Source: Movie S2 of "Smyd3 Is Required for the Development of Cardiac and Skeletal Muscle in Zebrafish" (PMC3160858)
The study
The authors inject 1- to 2-cell zebrafish eggs with morpholinos, antisense oligonucleotides meant to block production of Smyd3, a histone H3 lysine 4 methyltransferase. They then examine heart and trunk development, comparing with uninjected embryos and embryos given a control morpholino.

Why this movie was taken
It is one of three heartbeat movies at 48 hours post-fertilization (hpf): uninjected, control morpholino, and Smyd3 morpholino. This one shows a live embryo injected with the control, Smyd3-mis-MO, which has five mismatched nucleotides compared with the Smyd3 morpholino. The dose for this embryo is not stated. It is a single transmitted-light view with no fluorescent marker described; colours, including the reddish tints, are not explained as reporting anything. The methods describe observing embryos anaesthetized on ice under a macro zoom microscope. The printed bar reads 100 pixel, with no conversion to micrometres. No clock is printed, and frame interval and playback speed are not stated.

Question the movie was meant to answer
In an embryo given the control morpholino, what do the heart and its beating look like at 48 hpf?

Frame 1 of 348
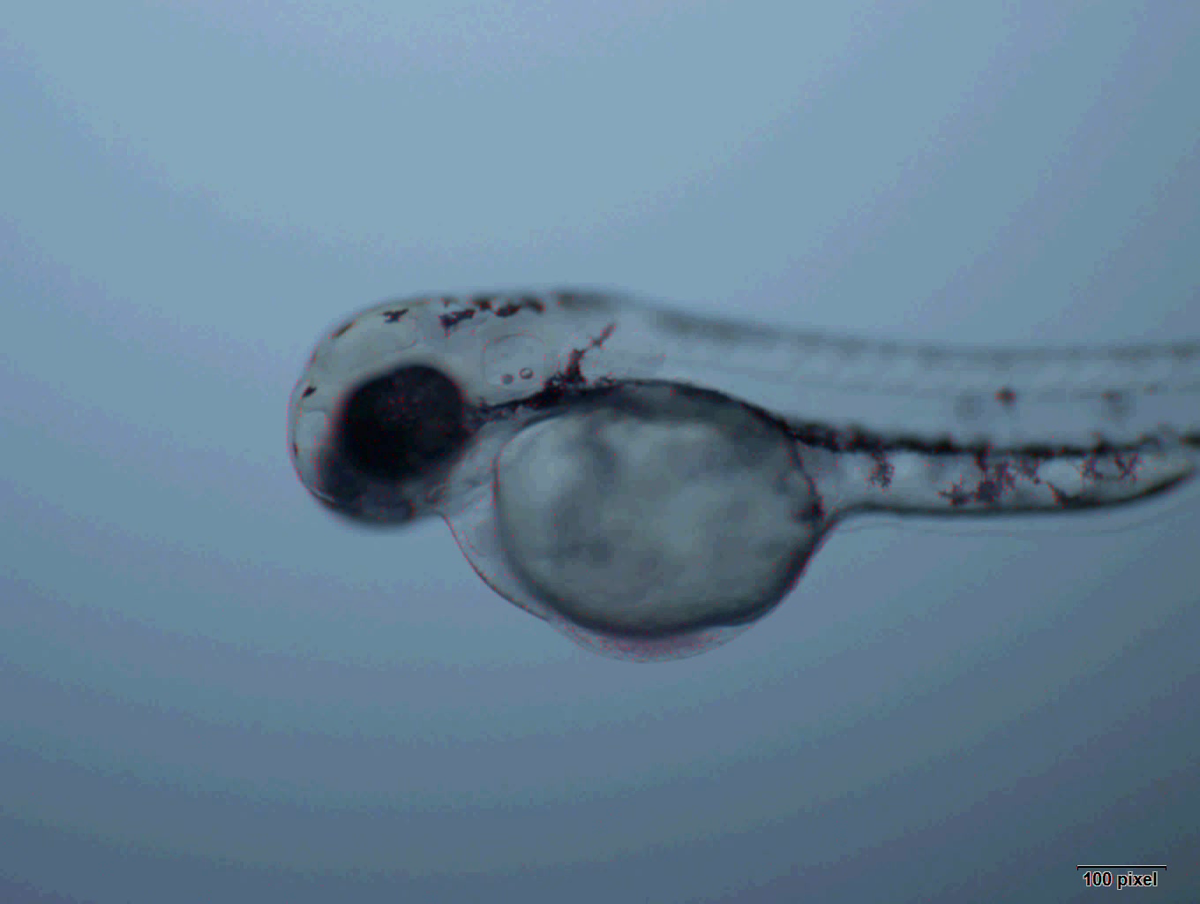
This 48 hpf zebrafish embryo lies side-on, its heart held in the pericardial sac between the lower head and the front of the yolk. At this age, as known from other work, the heart is a looping two-chambered pump. Pacemaker cells at the venous inflow start each beat, the wave of excitation crosses the thin-walled atrium, pauses at the atrioventricular canal, then contracts the thicker ventricle, which drives blood toward the gill arches and trunk. Venous blood returns over the yolk in the common cardinal veins; the granular layer under the yolk is probably that blood, though a still frame cannot show flow.

The mismatched morpholino should leave Smyd3 production largely intact, so this embryo tests whether injection itself disturbs the heart or its beat.

Development looks orderly: the eye is densely pigmented, the ear vesicle holds two otoliths, melanophores have branched over the head, yolk and trunk, and the visible trunk is straight. The pericardial wall bows gently from the head to the yolk without obvious ballooning, giving no clear sign of the fluid build-up that often accompanies heart failure in embryos. The transparent chambers are only faintly outlined, so their looping, contraction phase and rhythm cannot yet be judged.

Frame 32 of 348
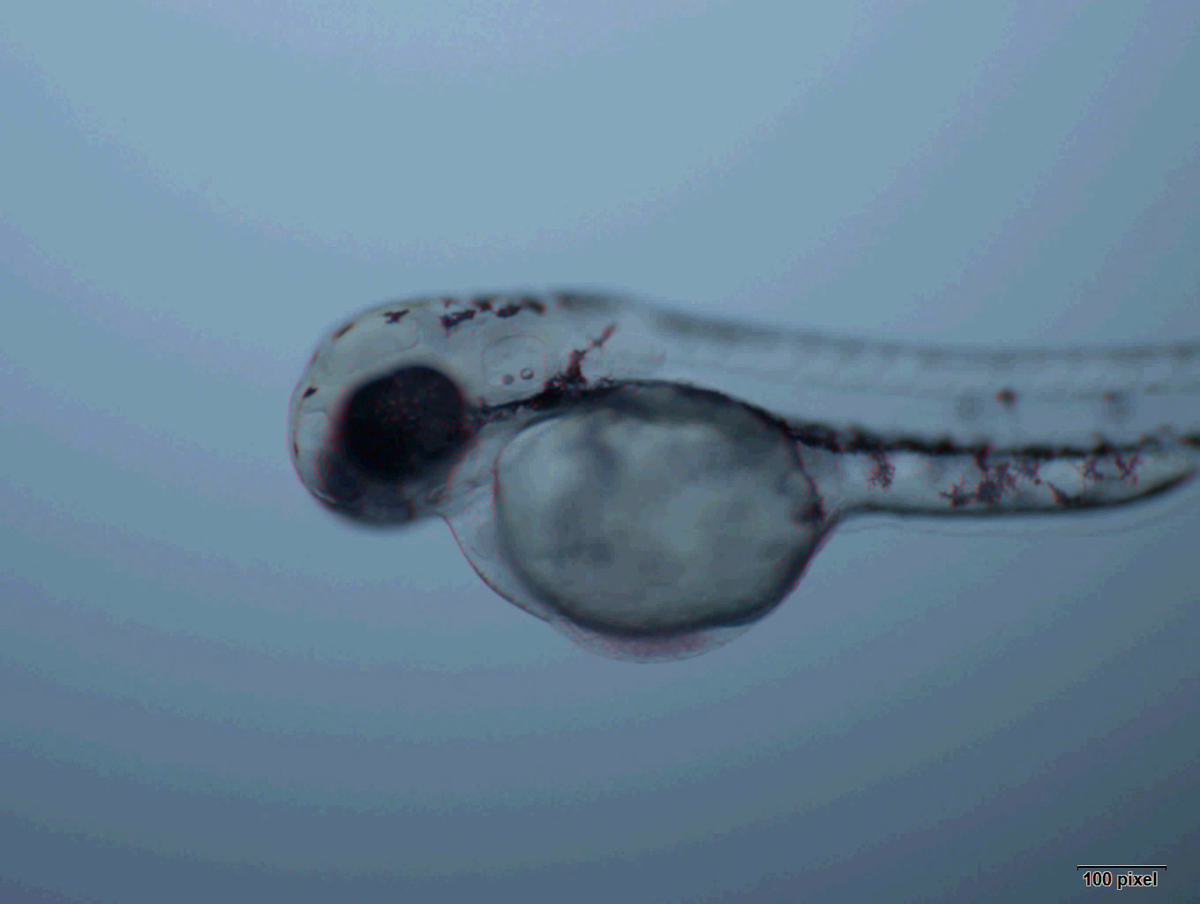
The heart is beating: a chamber in the upper and outer pericardial sac fills with blood at about frame 3 and again at about frame 19, and clears after each filling. Each time, the zone below the head turns greyer and finely speckled within a frame or two, stays so for three to five frames, then pales, while the eye, otoliths and trunk stay still. Red blood cells entering in diastole and leaving in systole explain this best. The chamber is probably the ventricle, because it lies toward the head, on the arterial side of the heart.

A rounded grey patch against the yolk, probably the atrium on the venous side, fades as that chamber fills and returns afterward. The alternation suits atrial contraction loading the ventricle. In other work, conduction already slows between the two chambers from about 36 hpf (PMC8558220), so the contractions come in sequence.

The granular layer under the yolk keeps its depth while its grain creeps toward the heart, so it is probably venous blood on its way to the atrium. The stillness of the body fits anaesthesia, which has not stopped the pacemaker.

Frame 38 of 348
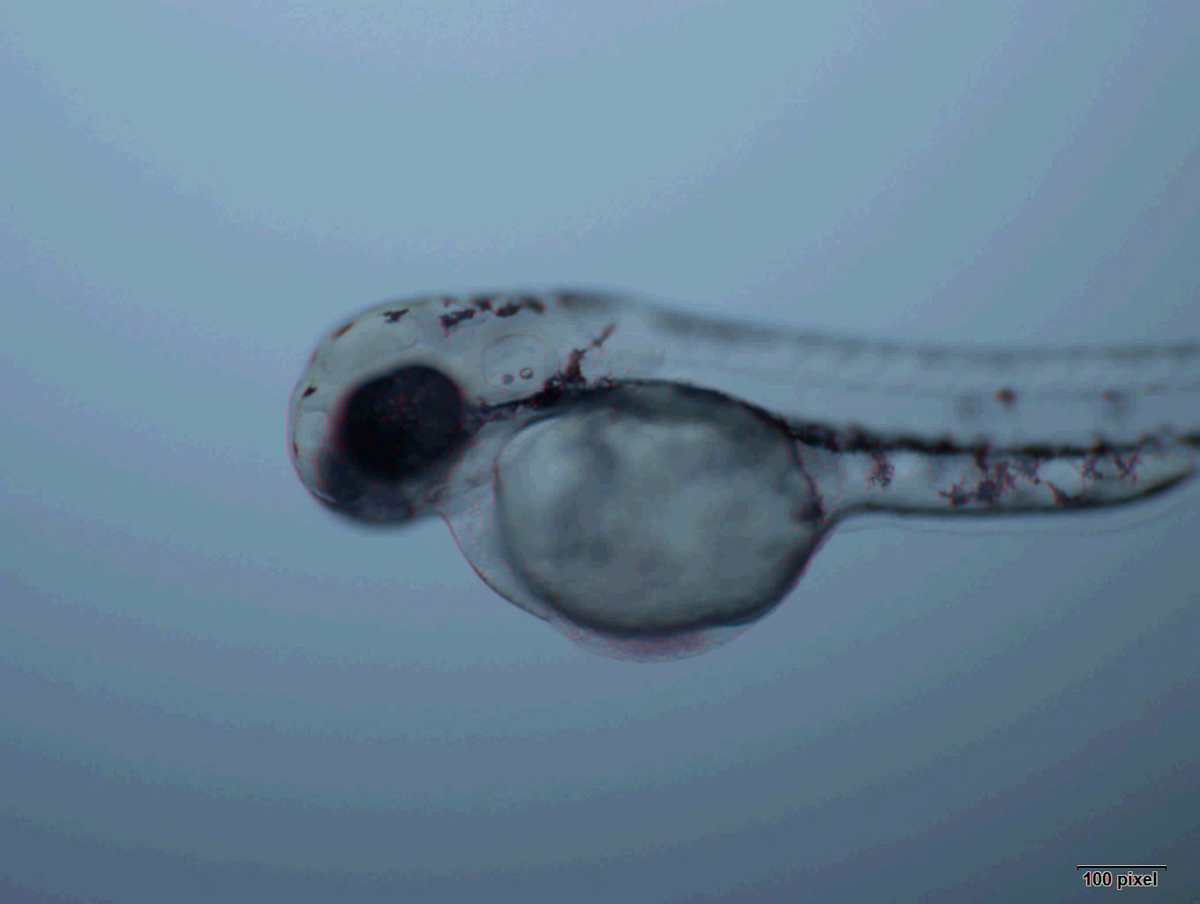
The ventricle, as I read the outer chamber, fills at frame 35 and begins to empty by frame 38, so this interval holds the third filling so far. The upper pericardial sac, between the lower head and the front of the yolk, is clear through frame 34. It turns greyer and finely speckled at frame 35, holds for three frames, and has partly cleared at 38, while the eye, otoliths and yolk edge stay still. Blood cells entering a relaxed chamber would scatter and absorb light this way.

In the same step the zone against the yolk pales, as it should if the atrium contracts and passes its blood through the atrioventricular canal. The chambers overlap in this view, so their identity rests on position and on this exchange and remains probable.

The filling comes 16 frames after the one near frame 19, matching the spacing of the first two, so the rhythm looks regular so far. The pericardial wall barely moves because blood passes from one chamber to the other inside the sac.

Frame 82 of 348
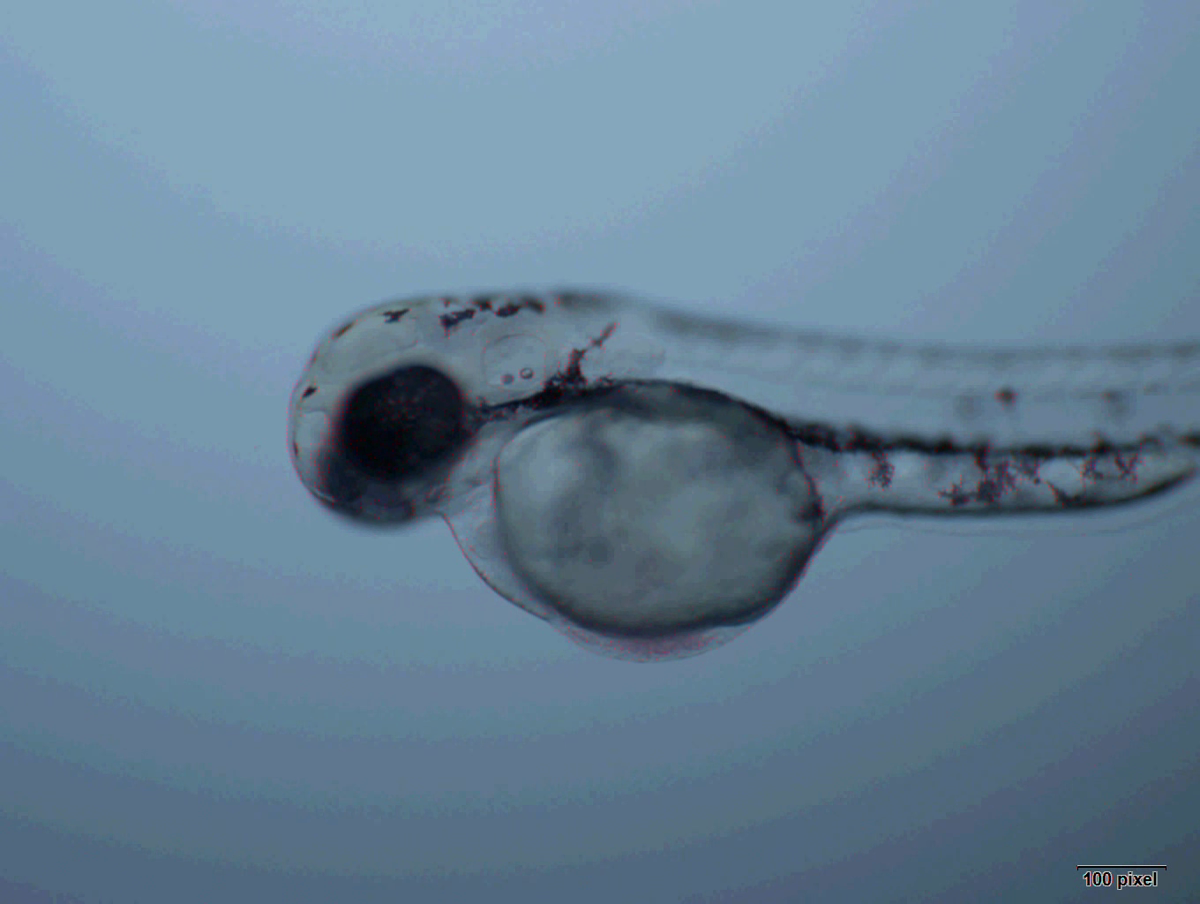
The heart beats on regularly, with the ventricle filling at about frames 50 and 67 and emptying after each. The grey, speckled zone in the upper and outer pericardial sac appears within a frame or so, lasts about five frames and then clears, while the eye, otoliths and yolk edge stay fixed. By frame 82 the zone is pale again and the rounded grey patch against the yolk is dense, which suits a full atrium just before the next ventricular filling.

Fillings fall 15 to 17 frames apart, so the pacemaker is firing steadily and each atrial beat is followed by ventricular filling, with none dropped.

The pericardial wall keeps its shallow curve, so no effusion is developing. The layer beneath the yolk keeps its outline while its grain moves toward the heart, fastest along the front of the yolk. That is what blood cells returning to the venous inflow would do. Steady depth with moving contents means inflow and outflow are balanced here, rather than blood standing still.

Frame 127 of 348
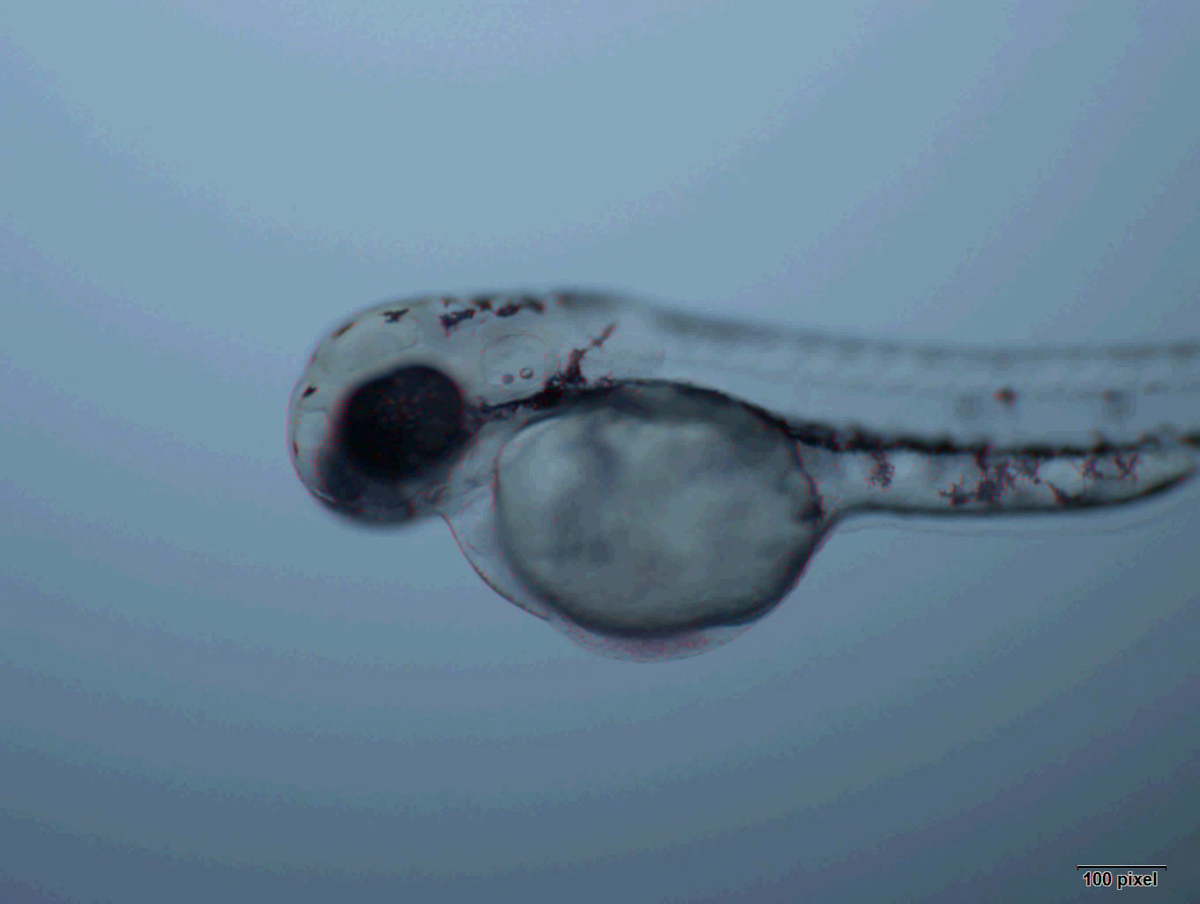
The ventricle fills and empties three times here, at about frames 83, 101 and 118, so the heart is plainly cycling. Each filling turns the upper and outer pericardial sac greyer and speckled. As it clears, the faint lower outline of the heart draws away from the pericardial wall toward the yolk, as a wall contracting in systole should. The eye, otoliths and yolk edge stay fixed. By frame 127 the ventricle is empty and the grey patch against the yolk, probably the atrium, has returned.

A moving wall alone would not explain the zone's reddening as well as darkening at each filling. Red blood cells entering the chamber would give both.

The blood layer under the yolk keeps its depth while its grain moves toward the heart, so venous return appears to keep pace with what the heart removes. The pericardial wall keeps its shallow curve. That agrees with a control morpholino sparing the heart, although oedema usually builds over hours.

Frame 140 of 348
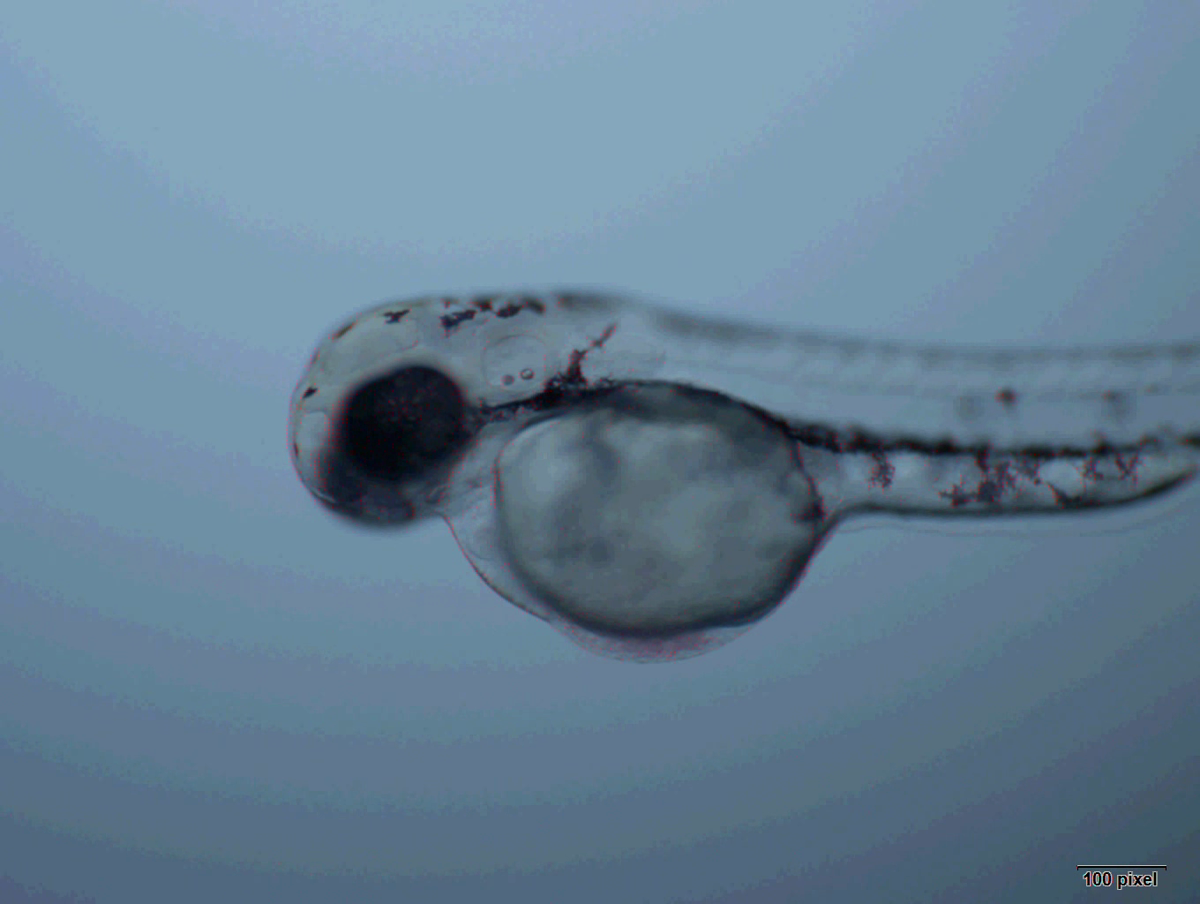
The heart passes through nearly one whole beat here. The ventricle is empty at frame 127, fills abruptly at frame 133, stays full for three or four frames and is empty again by frame 140. The upper and outer pericardial sac turns grey and speckled, then clears, while the eye, otoliths and yolk edge stay fixed.

The zone against the yolk behaves in the opposite way, paling at frame 133 just as the outer zone darkens. Atrium and ventricle exchanging blood would do this. Filling takes a frame or two and emptying several, which suits a ventricle loaded by a brisk atrial contraction and then squeezing more gradually. Blood arriving from the atrium as a concentrated bolus would sharpen the start in the same way.

The pericardial wall neither bulges nor draws in visibly, since the chambers trade volume within the sac. The blood layer under the yolk keeps its extent.

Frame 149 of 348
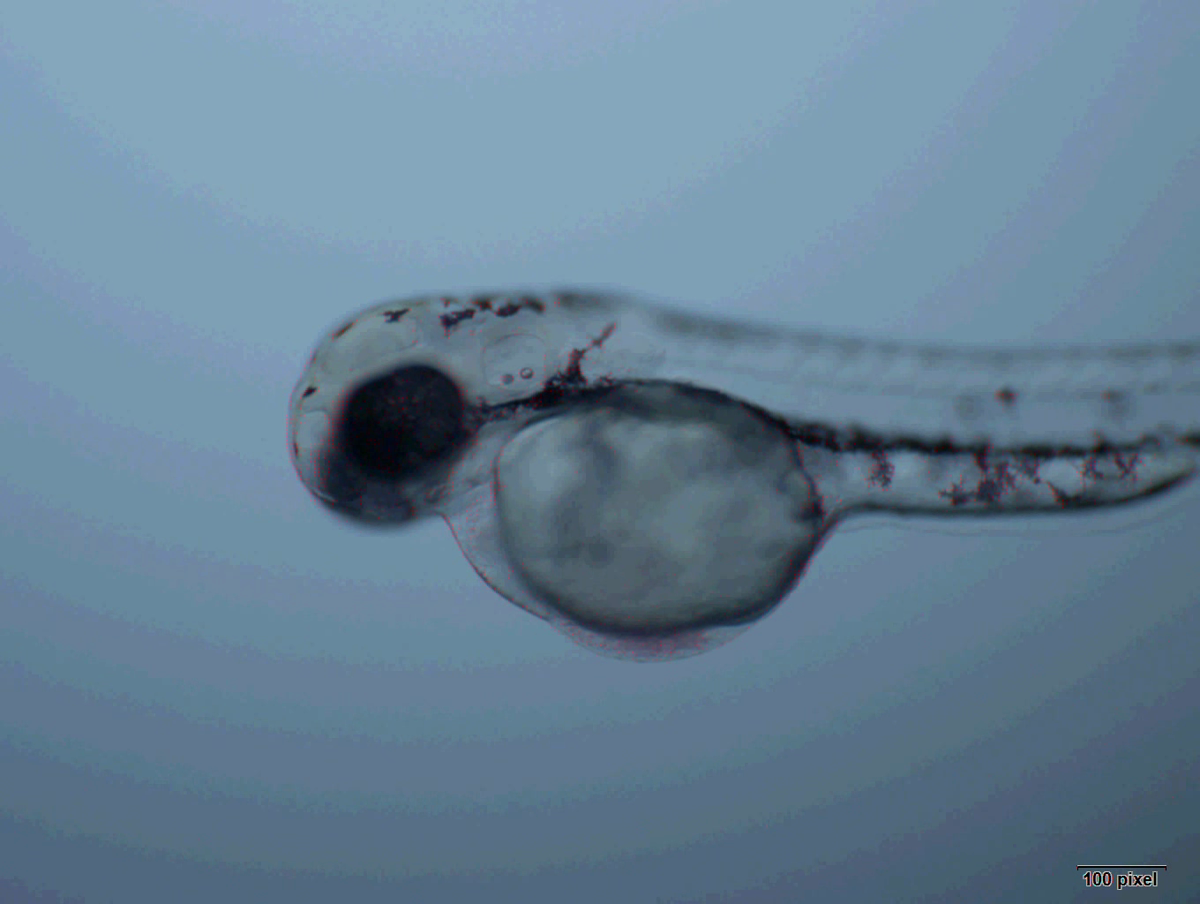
The ventricle stays empty for most of this interval and fills at frame 149, 16 frames after the previous filling. The upper pericardial sac, between the lower head and the front of the yolk, is clear through frame 148 and then turns greyer and speckled in a single step, while the eye, otoliths and yolk edge hold still. The zone against the yolk pales in the same frame, so the atrium has probably contracted and sent its blood forward.

During the clear frames the rounded grey patch beside the yolk is prominent. That suits an atrium taking in blood from the veins while the ventricle is contracted or not yet filled.

The pericardial wall keeps its curve and the blood layer beneath the yolk keeps its depth. Neither tells how much blood each beat moves, because the atrium can refill as the ventricle empties and the layer is fed from behind.

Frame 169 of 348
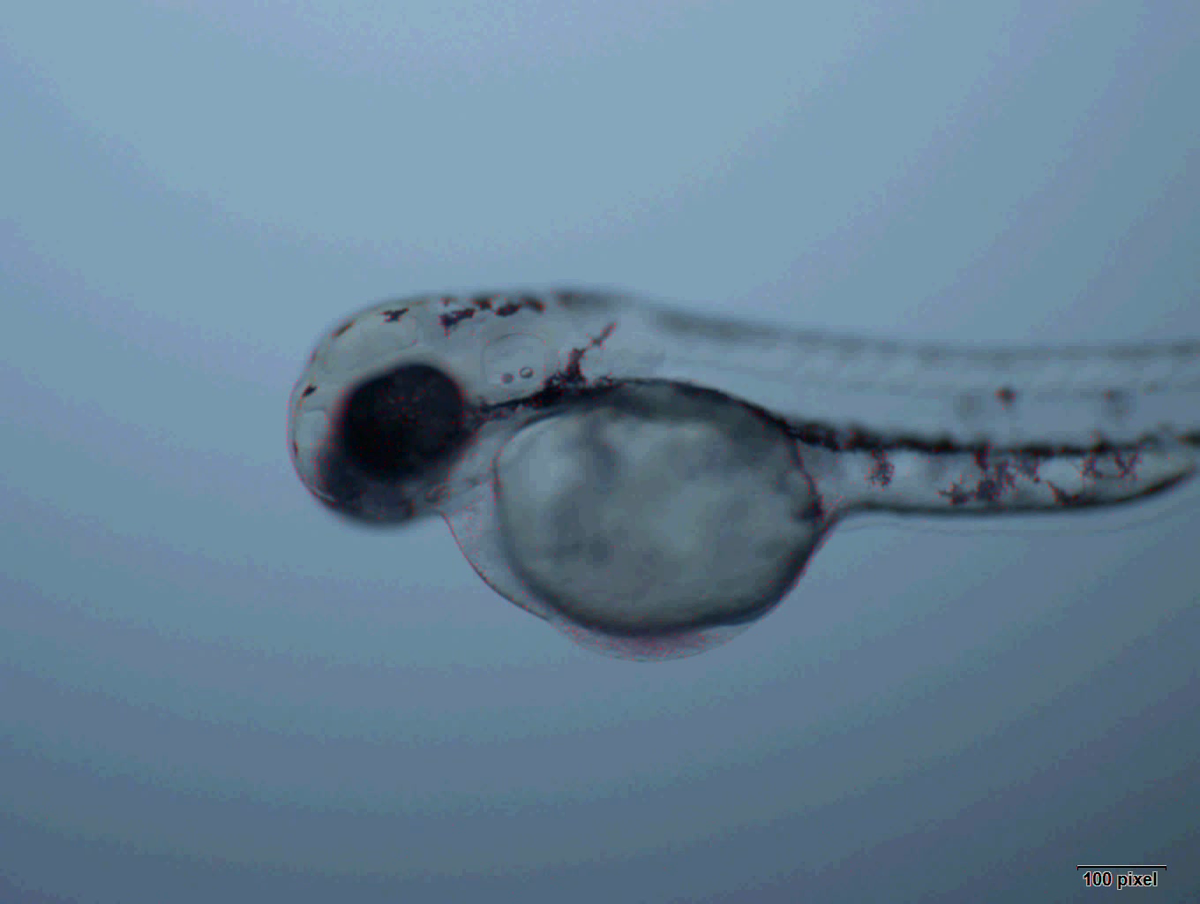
The heart completes one full beat here. The ventricle, filled at the start, holds its blood until about frame 153, empties by about frame 157, stays clear for some eight frames and fills again at frame 166. The upper and outer pericardial sac is therefore grey and speckled near both ends and pale between, with the eye and yolk edge fixed throughout.

As the ventricle clears, the curved lower outline of the heart becomes visible between the yolk and the outer wall and draws inward, which is ventricular systole. The rounded grey patch against the yolk then stands out, probably the atrium refilling from the veins. It fades again when the ventricle fills.

The two fillings are 17 frames apart, in line with earlier beats. The blood layer under the yolk keeps its depth and the pericardial wall its shallow curve, giving no sign of pooling or effusion.

